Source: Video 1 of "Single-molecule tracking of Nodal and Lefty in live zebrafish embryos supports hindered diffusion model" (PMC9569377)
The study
The authors label the secreted signalling protein Nodal (Cyclops, Squint) and its secreted inhibitor Lefty (Lefty1, Lefty2) with HaloTag and a fluorescent dye, and follow individual molecules between the cells of early zebrafish embryos (128-cell to sphere stage) by reflected light-sheet microscopy.

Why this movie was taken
It introduces the imaging and analysis, using Lefty2. The embryo was injected with Lefty2-HaloTag mRNA (dye JF549) and membrane GFP mRNA. Left: single Lefty2 molecules; cyan circles appear to mark detected spots (not stated). Center: membrane GFP, a still average of 10 frames, with tracked molecules overlaid. Right: detections added up over the movie in each pixel (Viridis colours, dark blue low to yellow high). Blue outlines: interfaces, where the membranes of two cells lie together. Red outlines: extracellular cavities, where more than two cells meet. Frames are 11.7 ms apart (10 ms exposure), about 11.7 s in total; clock at top right. Scale bar 10 µm.

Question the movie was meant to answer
Where are single Lefty2 molecules detected, and how do they move in the different regions?

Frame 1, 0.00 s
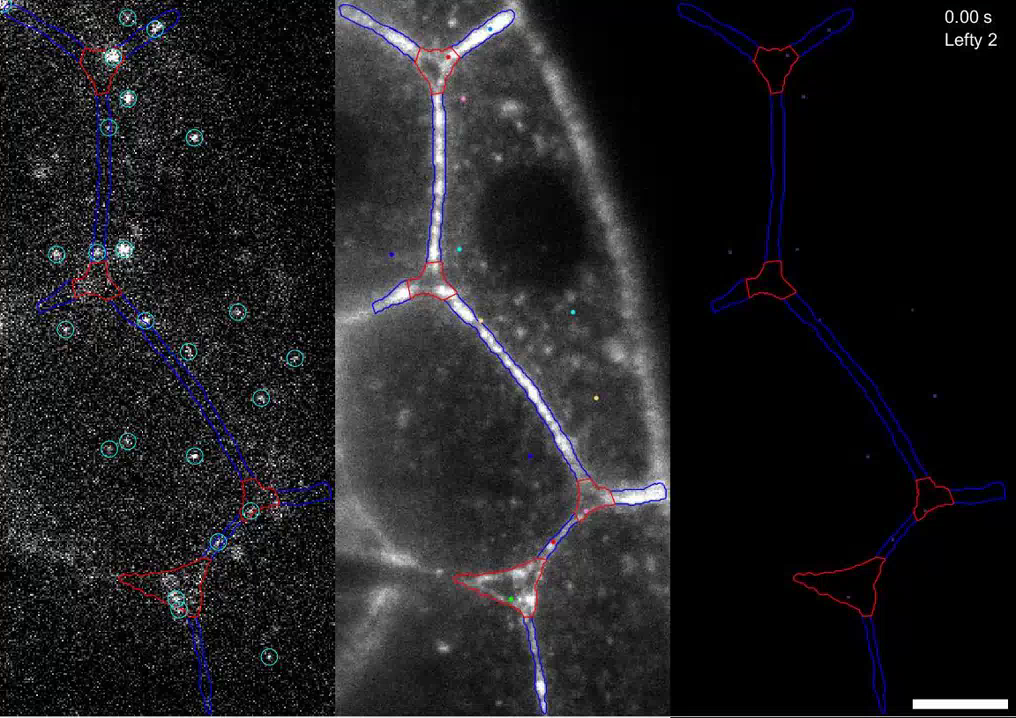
These are blastomeres of an early zebrafish embryo, packed together but leaving fluid-filled cavities where three or more cells meet. From injected mRNA, the cells make Lefty2-HaloTag, which should pass through the secretory pathway into this shared extracellular space. In other work, Lefty restrains Nodal signalling by binding Nodal and its co-receptor Oep, and it spreads farther than Nodal. The experiment probes how: a molecule in a cavity may diffuse through fluid, whereas one in the narrow cleft between two cells can repeatedly meet membrane and extracellular binding partners.

Membrane GFP shows the cells tightly apposed along bright, slightly beaded interfaces that link the cavities into a continuous network. One cell at the embryo's edge contains a large dark round region, probably its nucleus, surrounded by small membrane puncta, probably vesicles. Lefty2 is already present in all compartments: spots lie along interfaces, in several cavities and over cell bodies, where they probably represent protein still being secreted or taken back up. A few much brighter spots may hold several molecules. The accumulated map is nearly empty, so no preferred site can be read yet, and the fastest molecules may blur beyond detection even in 10 ms.

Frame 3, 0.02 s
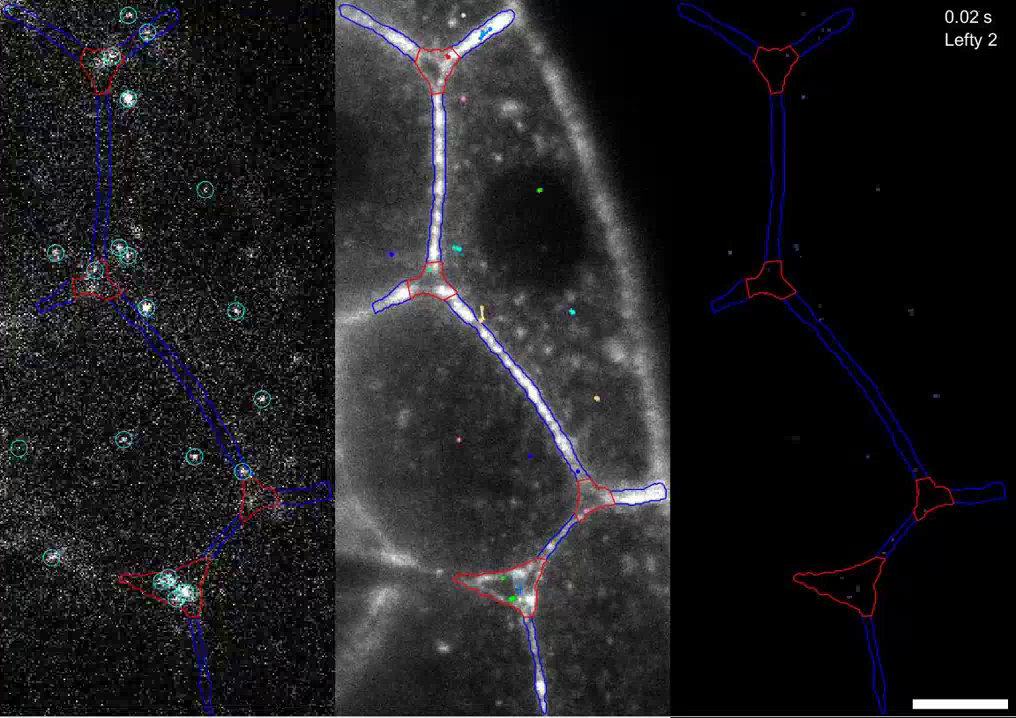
Lefty2 already shows two kinds of behaviour within two exposures: some molecules hardly move, while others shift by roughly a micrometre. Several spots over cell bodies stay almost in place, as expected if Lefty2 is held in vesicles or bound to a membrane. By contrast, one molecule at the upper end of the long diagonal interface moves about 1.4 µm to the cleft's edge, and another makes a short zigzag within the uppermost interface, so contact between two cells does not by itself immobilise Lefty2. Single steps are too few to measure diffusion.

Many other spots vanish and new ones appear, including a cluster in the lowest cavity; molecules probably enter and leave the thin light sheet, although bleaching, blinking or motion blur could also end a track. A bright spot near the second cavity now resolves into two, consistent with several molecules there. A faint detection over the probable nucleus may be a false or out-of-plane spot. The accumulated map remains too sparse to show a preference.

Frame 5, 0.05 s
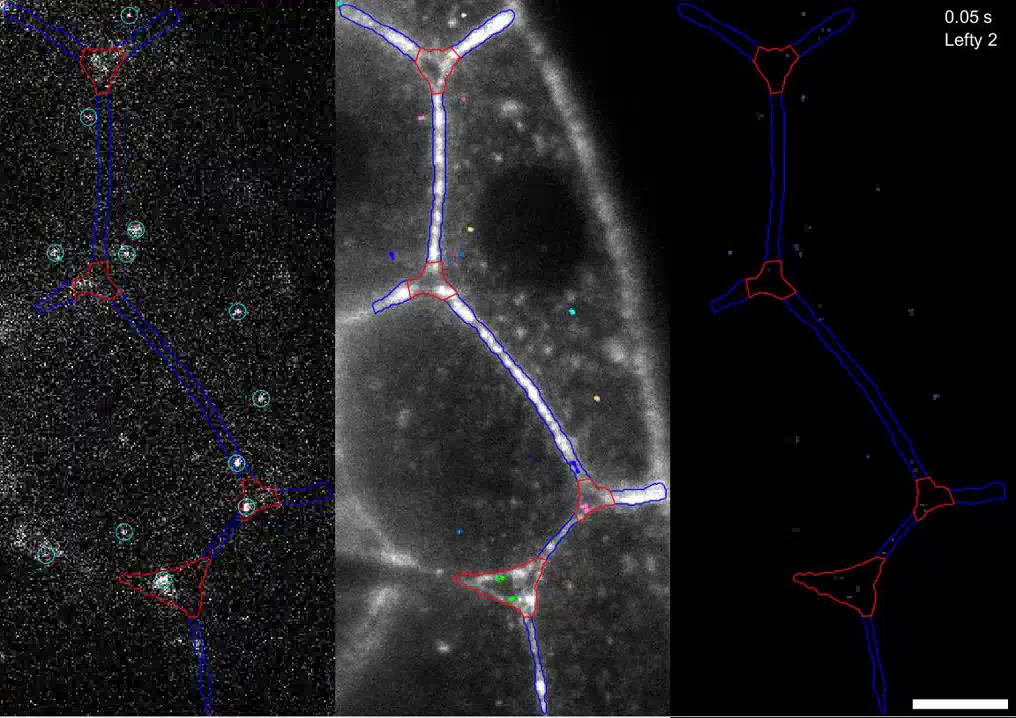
The contrast between slow and mobile Lefty2 holds up. At least four molecules over cell bodies have hardly moved over about 23 ms, which strengthens the case that they are held in vesicles or bound to a membrane. At the lower end of the long diagonal interface, one molecule has travelled about 1.1 µm back along the cleft, away from the cavity. Its track stays within the interface, as expected if the apposed membranes steer diffusion along the cleft, although such a short path could be chance.

Another molecule has appeared in the adjoining cavity and already has a short track. The lowest cavity has fewer detections, while the two upper cavities hold hazy signal but no detected spot; fast molecules probably blur there, though out-of-focus light would look similar. The spot over the probable nucleus is gone, favouring a false or out-of-plane detection. The map still shows no preferred compartment.

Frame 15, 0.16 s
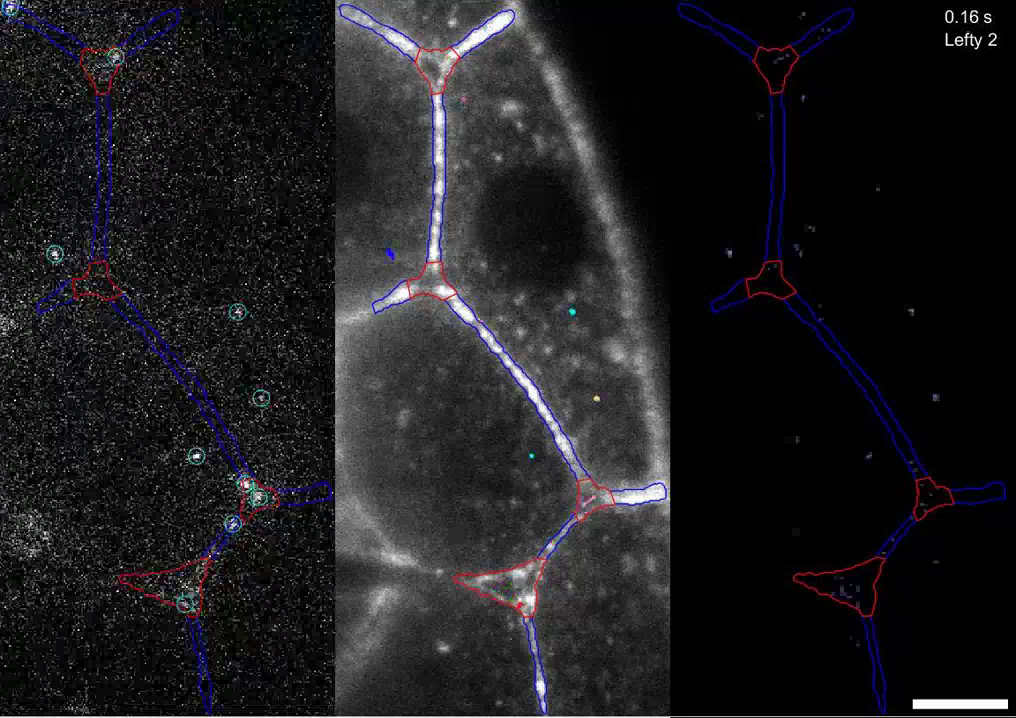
Lefty2 over the cell bodies now thins quickly to a few held molecules. Apart from three that persist, cell-body spots fall from about ten in the first exposures to one or two by 0.16 s while the general fluorescence fades, so most of that initial pool probably bleaches or leaves focus. The three stay almost where they were about 110 ms ago, far longer than diffusion in open fluid would allow, so vesicle or membrane retention remains the best explanation. Another, in the large lower cell, disappears and is redetected in the same place, so some lost tracks probably reflect blinking or fading below threshold.

In the lowest cavity, a dense group of detections peaks at 0.07 s and then thins to one spot in a corner; several molecules probably crossed the light sheet. The two upper cavities' haze also rises, briefly yields detections and falls, which favours fast Lefty2 over steady out-of-focus light. In the cavity below the diagonal interface, a fresh track already spans about 1.5 µm, as expected for molecules moving freely in fluid.

The map is gaining counts in the lowest cavity, but each stationary molecule also adds a count in every frame it is detected, so counts do not equal molecules.

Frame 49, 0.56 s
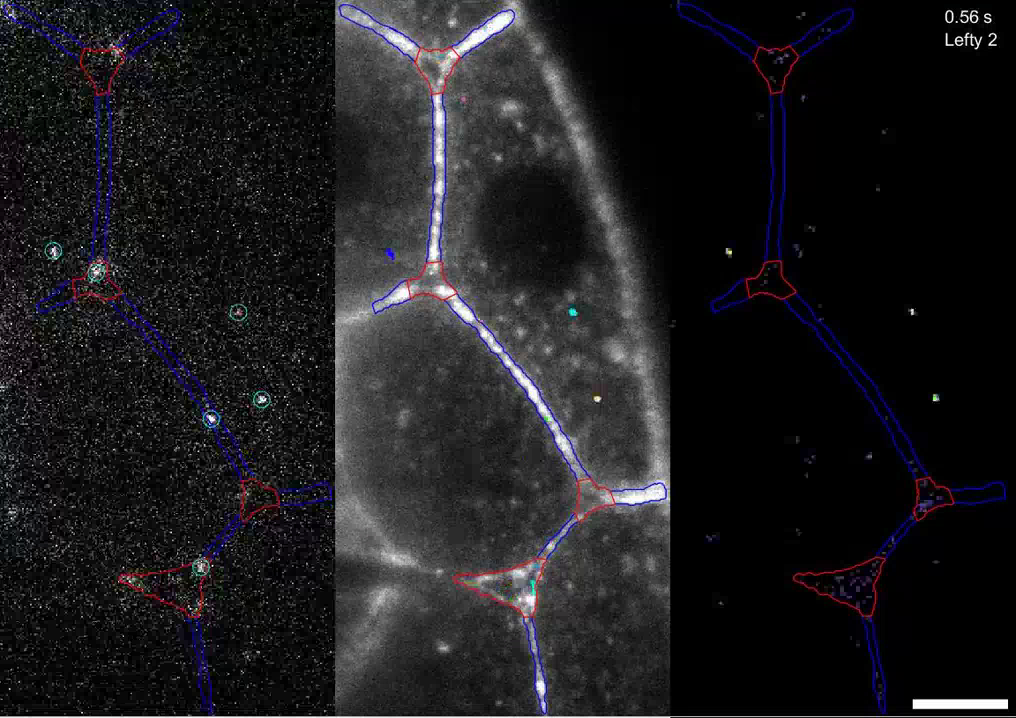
Lefty2 now shows a clear contrast: a few held molecules report from nearly fixed points, while the cavities are visited by many short-lived, mobile ones. The three held spots over cell bodies remain within about 0.4 µm of their positions after another 0.4 s, which fits slow vesicles or membrane-bound protein. The held molecule in the large lower cell is gone by 0.23 s, from bleaching or leaving the light sheet. Elsewhere over that cell, a different molecule moves roughly 1 to 2 µm at 0.37 s, so not all signal over cell bodies is immobile; it could be intracellular or on membrane above or below.

The lowest cavity fills with haze at 0.23 s, then yields detections and micrometre-scale tracks, as expected for diffusion in fluid. Molecules also appear briefly in interfaces, now on the long diagonal one.

The map's brightest pixels mark the held spots, whereas cavity counts are spread out. Interfaces remain sparse, with no sign yet of strong Lefty2 trapping there.

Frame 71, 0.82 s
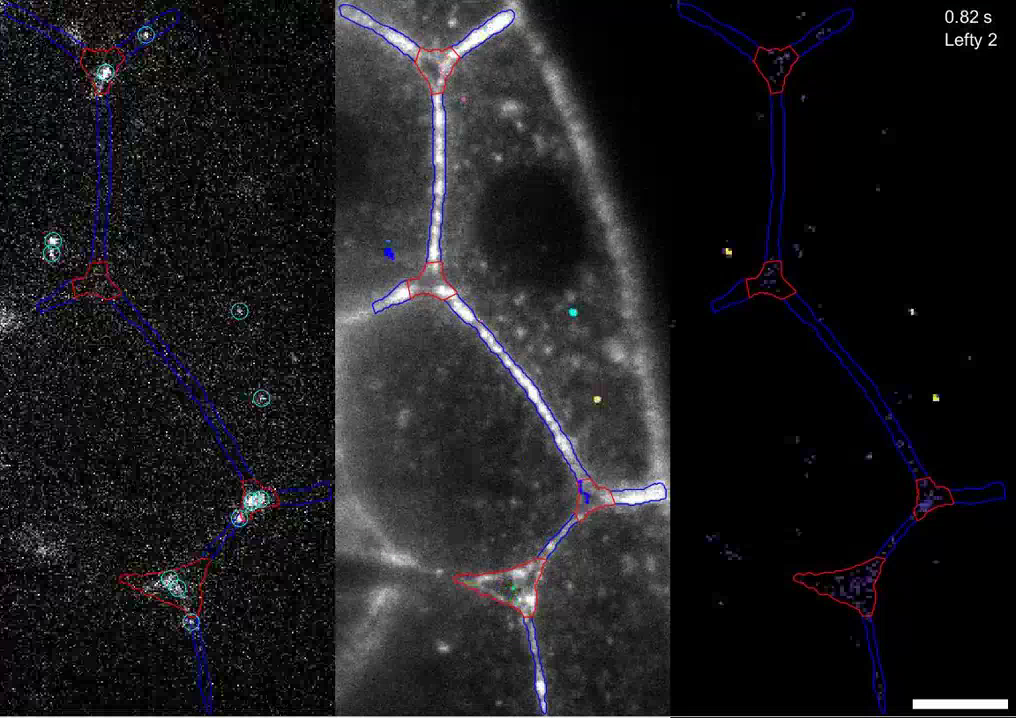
Lefty2 now shows intermediate behaviour, stopping briefly inside a cell contact. On the long diagonal interface, where a spot sat at 0.56 s, one lies about 3 µm nearer the adjoining cavity from 0.61 to 0.66 s, moving only about 0.2 µm, and remains within another 0.6 µm until 0.73 s. A stop of about 0.12 s fits brief binding or obstruction. A spot reappears at the first site at 0.63 s, while the other is still lit, so at least two molecules are involved.

Detections reach the cavity's rim at 0.70 s and its lumen at 0.75 s. The slowed spot is still in the cleft at 0.73 s, so the rim detections are other molecules rather than its escape. By 0.82 s that cavity holds several detections and a track of over 2 µm, as expected for mobile protein in fluid.

At the large lower cell's far border, which is not outlined, detections lie within about 1.5 µm from 0.63 to 0.75 s, then are lost; Lefty2 may be slowed at membrane there.

The three held molecules persist, one now with a neighbour. The map gains counts across the lower cavities, while interfaces still accumulate few.

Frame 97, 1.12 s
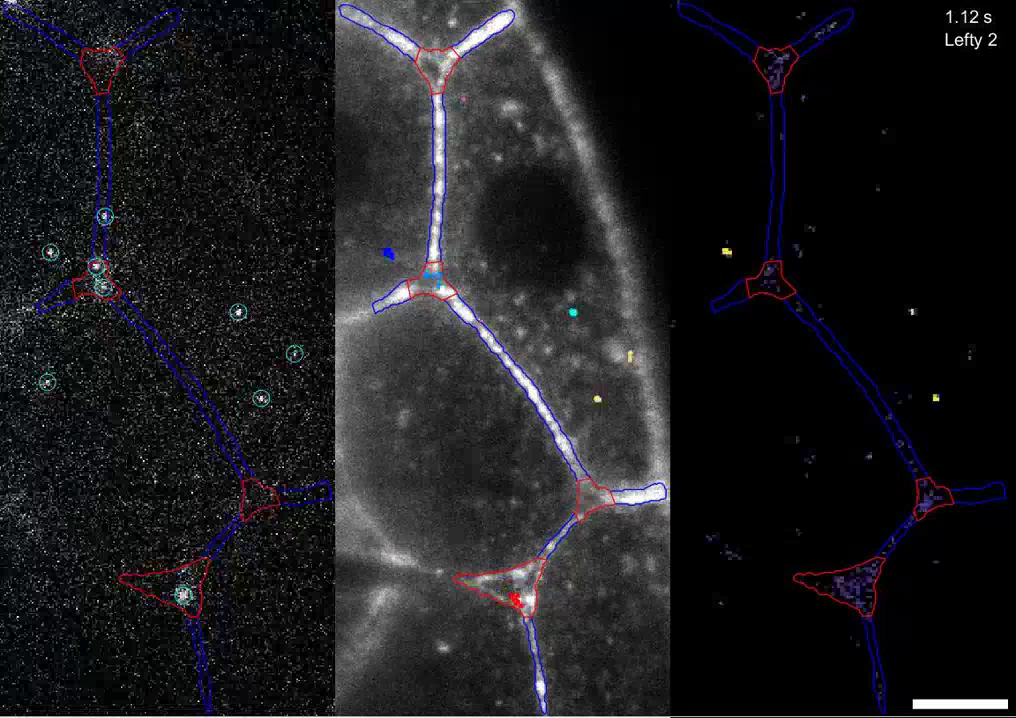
Lefty2 returns repeatedly to one cavity mouth without clearly staying there. At the upper end of the short interface joining the two lower cavities, spots lie near the same place at 0.82, 0.87, 0.94, 0.98 and 1.01 s. In between, a spot shifts about 0.7 µm by 0.84 s or nothing is detected, and the map shows no bright pixel at this point. Passing molecules or brief, interrupted stops explain this better than one bound throughout. By 1.03 s a spot lies at the lower end.

The cavities fill and empty within tens of milliseconds and independently of one another: the uppermost is crowded at 0.89 s while the lower two are nearly empty, and three are lit together at 0.98 s. That fits diffusion through the light sheet in separate pockets of fluid.

The three held molecules persist past one second. In the edge cell, a spot is detected again beside a large GFP-marked punctum where one was seen between 0.35 and 0.54 s. It moves within about 1 µm from 1.01 s, perhaps on a vesicle. The map gains counts mainly in cavities, but also along the uppermost interface.

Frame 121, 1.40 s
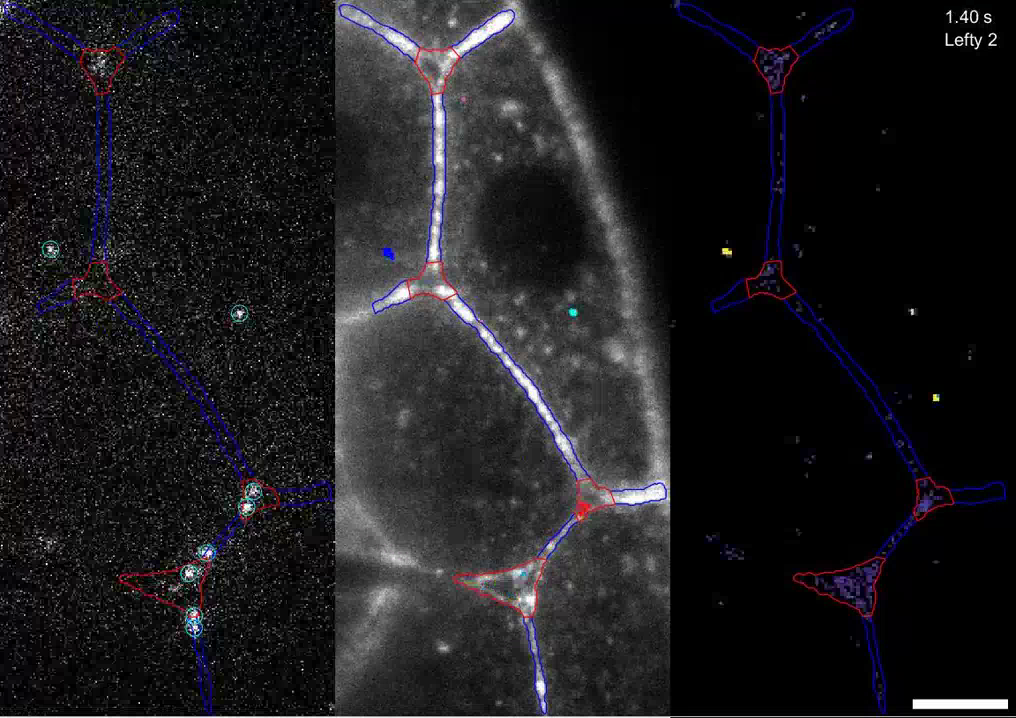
Lefty2 moves slowly for a moment inside a cell contact, now with a linked track. Midway along the long vertical interface, a molecule shifts by about 1.3 µm from 1.22 to 1.31 s, then is lost. Another study's effective diffusion for Lefty2 (about 19 µm²/s, quoted in PMC4887204) predicts a typical displacement near 1.8 µm along a cleft in that time. Brief binding or obstruction by the apposed membranes is therefore possible, but this short travel does not require it.

In the cavities, Lefty2 again arrives in bursts: the uppermost one is crowded around 1.22 to 1.26 s and has dimmed by 1.31 s. The two lower cavities hold detections between 1.26 and 1.40 s, so fluid exchange there goes on independently. Detections also recur at the top of the lowest interface over this period, which suggests exchange between cavity fluid and cleft.

One of the three held molecules, in the edge cell, is gone by 1.17 s, through bleaching or leaving the light sheet; its bright map pixel is now only a record. The other two persist. Cavities still gather most new counts.

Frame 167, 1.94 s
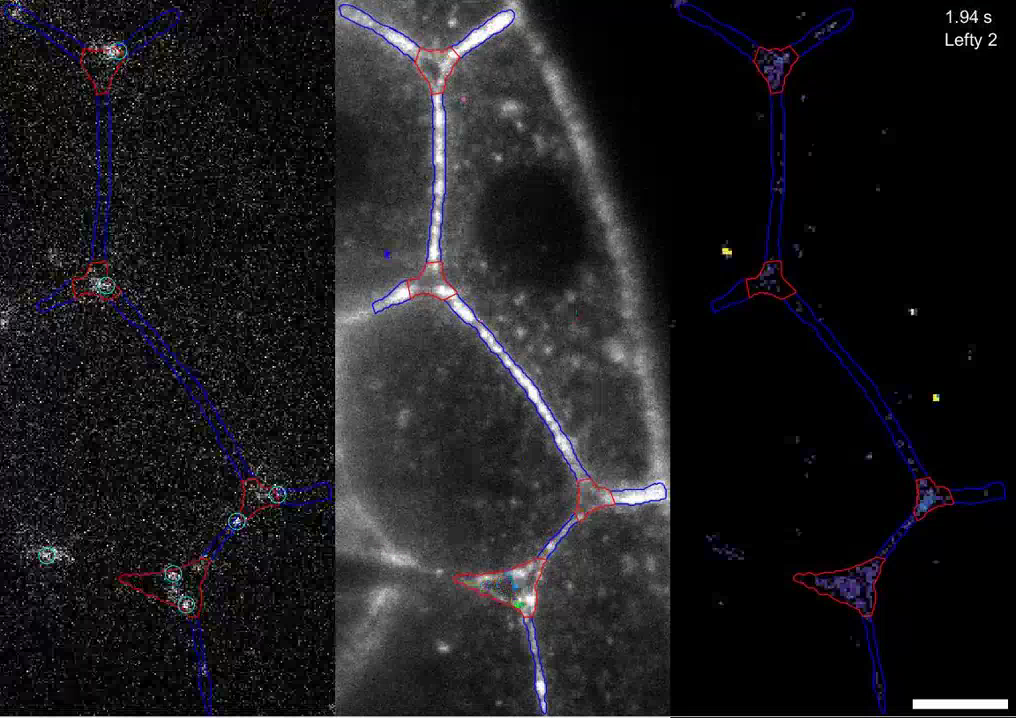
Lefty2 crowds one cavity for unusually long. Between the diagonal and short interfaces, bright signal and several detections fill the lumen from about 1.43 to 1.75 s, strongest at 1.59 to 1.68 s, and have largely gone by 1.78 s, leaving higher counts on the map. A dense track folds back within the lumen, as expected for diffusion bounded by membranes. The long stay could mean several molecules at once, a slower complex, or tracks linking different molecules.

At the mouth of the lowest interface, a spot is detected within about 0.3 µm of one place in most frames from 1.40 to 1.54 s, which fits brief retention where cleft opens into cavity. Others recur within roughly 1.5 µm until 1.78 s.

In the short interface's upper end, spots recur within about 1 µm from 1.68 to 1.94 s. They are absent in many frames between, and a track at 1.85 s runs along the cleft, so these are probably passing molecules.

The two held spots are detected with gaps, probably through blinking or fading. Lefty2 also recurs at the large lower cell's far border.

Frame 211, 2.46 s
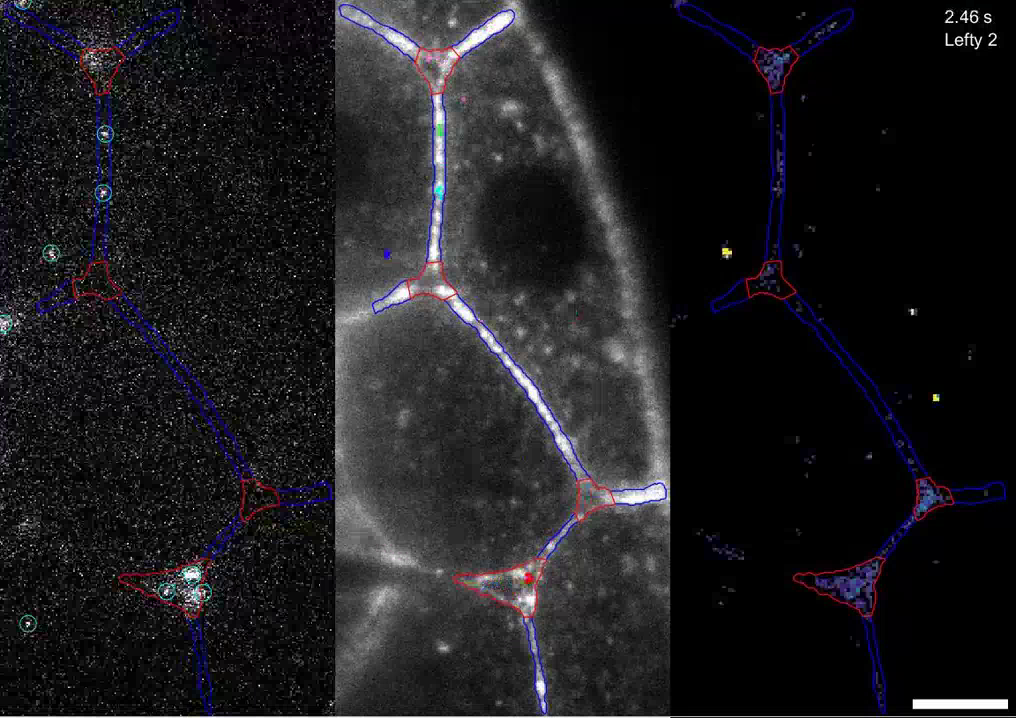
Lefty2 wanders within a cell contact instead of passing straight through. Midway along the long vertical interface, detections from 2.13 to 2.29 s stay within about 2 µm, but shift back and forth by up to 2 µm between exposures 23 ms apart. Spots at 2.20 and 2.29 s coincide because one has come back, not because it held still, so diffusion along the cleft explains them without binding; two alternating molecules are also possible. From 2.36 to 2.46 s a spot lies about 2.5 µm farther toward the cavity below, perhaps the same molecule. Another appears about 6 µm above it at 2.46 s, so molecules enter this cleft repeatedly, and its map is gaining counts.

At cavity mouths, Lefty2 returns to the same points after gaps. A spot reappears at the upper end of the short interface at 2.29 s, almost where one was at 1.94 s; another recurs where the diagonal interface opens, at 2.11 and 2.39 s. This favours successive visits, though geometry could funnel molecules there.

The lowest cavity alternates between haze and bursts, ending bright while its neighbour empties. One held molecule is detected through most of the interval from 2.01 s; the other only intermittently.

